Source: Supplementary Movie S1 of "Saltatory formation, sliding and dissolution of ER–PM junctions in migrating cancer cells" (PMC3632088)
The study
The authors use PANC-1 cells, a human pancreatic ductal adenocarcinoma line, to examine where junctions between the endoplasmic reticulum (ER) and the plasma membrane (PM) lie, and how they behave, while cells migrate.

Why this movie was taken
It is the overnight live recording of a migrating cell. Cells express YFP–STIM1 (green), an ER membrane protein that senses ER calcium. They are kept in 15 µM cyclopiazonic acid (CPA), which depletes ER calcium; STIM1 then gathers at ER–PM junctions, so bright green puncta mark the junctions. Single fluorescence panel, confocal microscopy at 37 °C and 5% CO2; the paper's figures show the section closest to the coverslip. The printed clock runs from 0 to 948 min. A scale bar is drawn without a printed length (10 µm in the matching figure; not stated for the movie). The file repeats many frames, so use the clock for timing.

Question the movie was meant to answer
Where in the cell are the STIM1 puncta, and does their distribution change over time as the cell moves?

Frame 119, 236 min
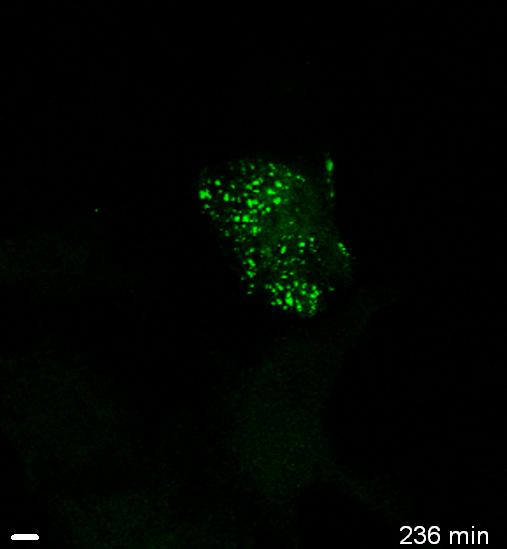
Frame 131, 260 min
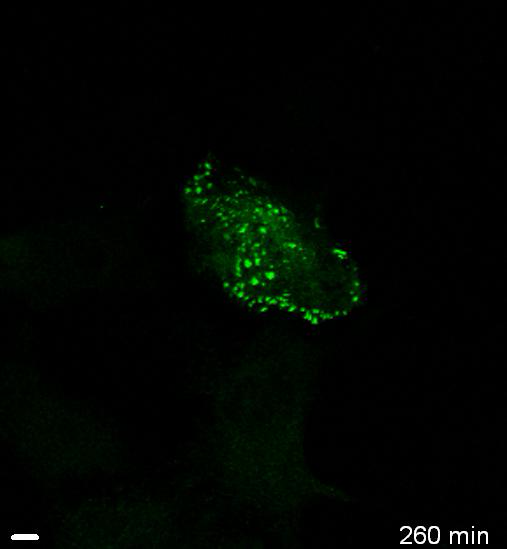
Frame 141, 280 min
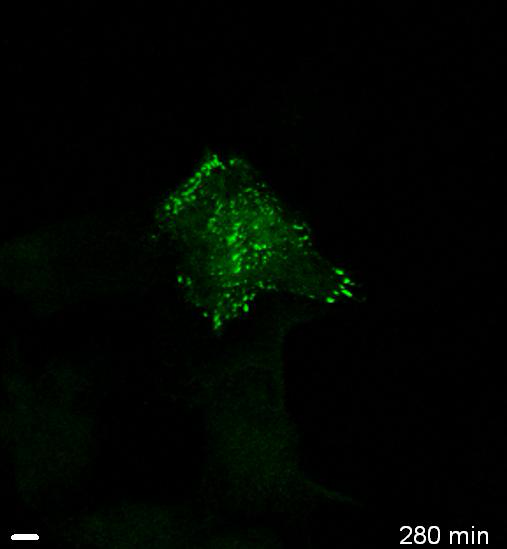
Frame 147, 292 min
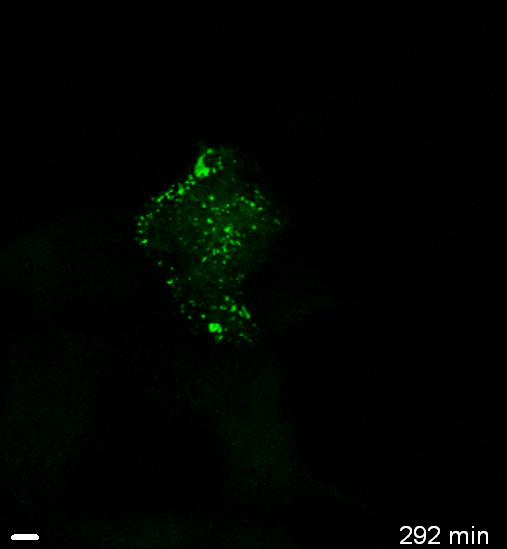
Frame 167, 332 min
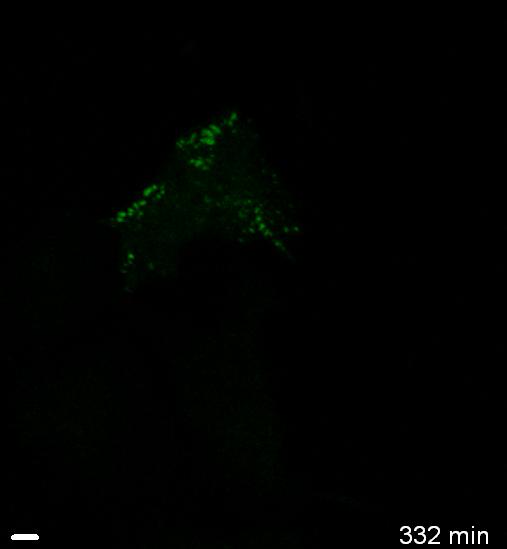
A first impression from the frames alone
Newly spread lobes first fill with ER-PM junctions, then lose the inner ones and keep a row at the rim. Seen in frames: STIM1 puncta cover a new lobe, then its interior empties while a row stays at the margin. The notes count four cases, with interior coverage falling from 12-17% to 2-4% and the rim changing little. Inference: inner junctions probably disassemble selectively rather than all sliding outward, as if the membrane behind the rim loses what holds ER to it, such as adhesion or cortical actin. Stores are held empty, so STIM1 refilling is an unlikely cause. The lower-right lobe at 620-740 min stayed filled, so the sequence is conditional, and what decides it is unknown. The interior membrane lifting off the coverslip is the main rival.

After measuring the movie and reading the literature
Inner membrane contacts vanish behind cell's spreading edge
In one crawling cancer cell, contact points between an internal membrane network and the cell surface disappeared from the middle of four out of four chosen lobes over about 30 to 65 minutes while a row stayed along the rim; one comparison lobe stayed filled, and the paper already shows the rim-only end state.

STIM1 puncta mark places where the ER touches the plasma membrane in a store-depleted PANC-1 cell. The first reader saw four lobes fill with puncta and then empty, leaving a rim row. This is one cell, and the only other movie repeats part of it, rotated, so nothing here is independently repeated.

Emptying is real in 4 of 4 chosen lobes: inner coverage fell from 10.3 to 0.0%, 6.6 to 1.7%, 11.2 to 0.3% and 16.9 to 0.2%, while the rim rose in three. One comparison lobe stayed at 10-12% for two hours.

Filling first is less general. In the lead case the fresh ground almost never held puncta (3% of pixels); older ground emptied. That lobe is also the authors' retracting tail. In an unselected scan of 14 newly covered patches, 9 filled while already interior, and 8 of those 9 later fell below half. Some patches overlap the chosen lobes.

How are inner puncta lost? Inner rows end in kymographs without joining the outer row. One of 34 tracked inner spots ended near the rim, but tracks broke everywhere, including all 30 rim tracks. Allowing for size, brightness and crowding, inner puncta were about three times as likely to vanish as rim puncta (2.96, 1.94-5.47; 44 of 574 against 46 of 1306). This is not resolved in case 1, and the filled comparison lobe leans the same way, so it does not explain why some lobes empty. Falling births do not explain case 3.

A simpler account covers part of this: puncta are dense near any edge, so a patch can look filled because it was recently rim. Lift-off of the membrane remains possible: diffuse signal fell by about a quarter in two cases and held or rose in two. No marker of membrane, adhesion or actin is present, so the cause is untested.

The paper already states that a region behind the leading edge is largely free of puncta, plots signal falling there as the front advances, and describes sudden edge formation and tail dissolution. Its snapshot figures show puncta near edge actin, vinculin and the ER edge. It does not describe a filled lobe clearing without withdrawal. Gong and colleagues saw stationary, short-lived front contacts that grow towards the back, unlike the loss here.

I see a modest extension of published behaviour: junctions left behind the edge usually vanish in this cell.

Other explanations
1. Band rule only: puncta live near any edge, and a patch looks 'filled' because it was rim before. For: whole-movie profile peaks at 7-14 px; 5 of 14 unselected patches never filled as interior. Against: 9 of 14 did fill while deeper than 14 px; case 3 emptied with its front moving only from 52 to about 60 px. Explains part of it; about 0.4 as the main account of 'filling'. It does not say how puncta are lost.

2. Interior lifts out of the basal section. For: diffuse signal inside relative to cell falls 1.00 to 0.75 (case 1) and 1.19 to about 0.9 (case 3). Against: about unchanged in case 4, rises 1.14 to about 1.7 before 1.50 in case 2. A lift of a few hundred nm is not excluded. About 0.2.

3. Sliding to the rim. For: the paper shows sliding in tails; case-4 outer clusters move with the edge. Against: 1 of 34 tracked inner spots ended near the rim, with broken tracks. About 0.1 as main route.

4. Brightness, bleaching or threshold. Against: per-frame normalisation, three thresholds, control filled in dim frames. Under 0.05.

5. Case 1 is preparation for tail retraction: its front stops at about frame 130, then withdraws, and the authors use it as their tail example. About 0.6 for case 1 alone.

6. Store refilling: CPA throughout and adjacent rim bright; unlikely, not measured.

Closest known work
Nearest: PMC3632088 (source, opened), same cell and movie: devoid zone behind the edge, sudden edge formation, dissolution in tails. Left as new: the time order (interior filled, then cleared) outside withdrawal, and a higher adjusted inner loss.

PMC11236710 (Gong 2024, passages opened): in RPE-1 cells contacts are mostly stationary on the substrate and front contacts are small and last about 2 min. Same: stationary, unstable near the front. Differs: full stores, MAPPER reporter, and contacts grow towards the back, whereas here those behind the rim vanish.

PMC4785603 (2016, passages opened): fixed PANC-1 cells, STIM1 puncta just behind the IP3 receptor band; no time course of clearing.

PMC7159923 (abstract only): STIM1/Orai1 near focal adhesions and calcium-driven adhesion disassembly; a possible mechanism, untested here.

PMC3953390: not in the open collection, unread.

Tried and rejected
- S2 as an independent repeat: rejected, same frames rotated.
- 'The rim row is retained': not shown. 0 of 48 end rim spots traced to the start, but tracks break in inner and rim spots alike.
- First hazard contrast ignored crowding, which hides losses at dense rims; replaced by the adjusted one.
- Inner loss as specific to emptying lobes: not shown, control leans the same way.
- Falling births as a general cause: not upheld in case 3.
- Emptying only when the edge advances: not upheld in case 3.
- First segmentation run returned nothing, redone.
- Physical scale: S1 bar 28 px, S2 bar maps to about 45 S1 px; if that is 10 um, the S1 bar is nearer 6 um, so I report pixels.

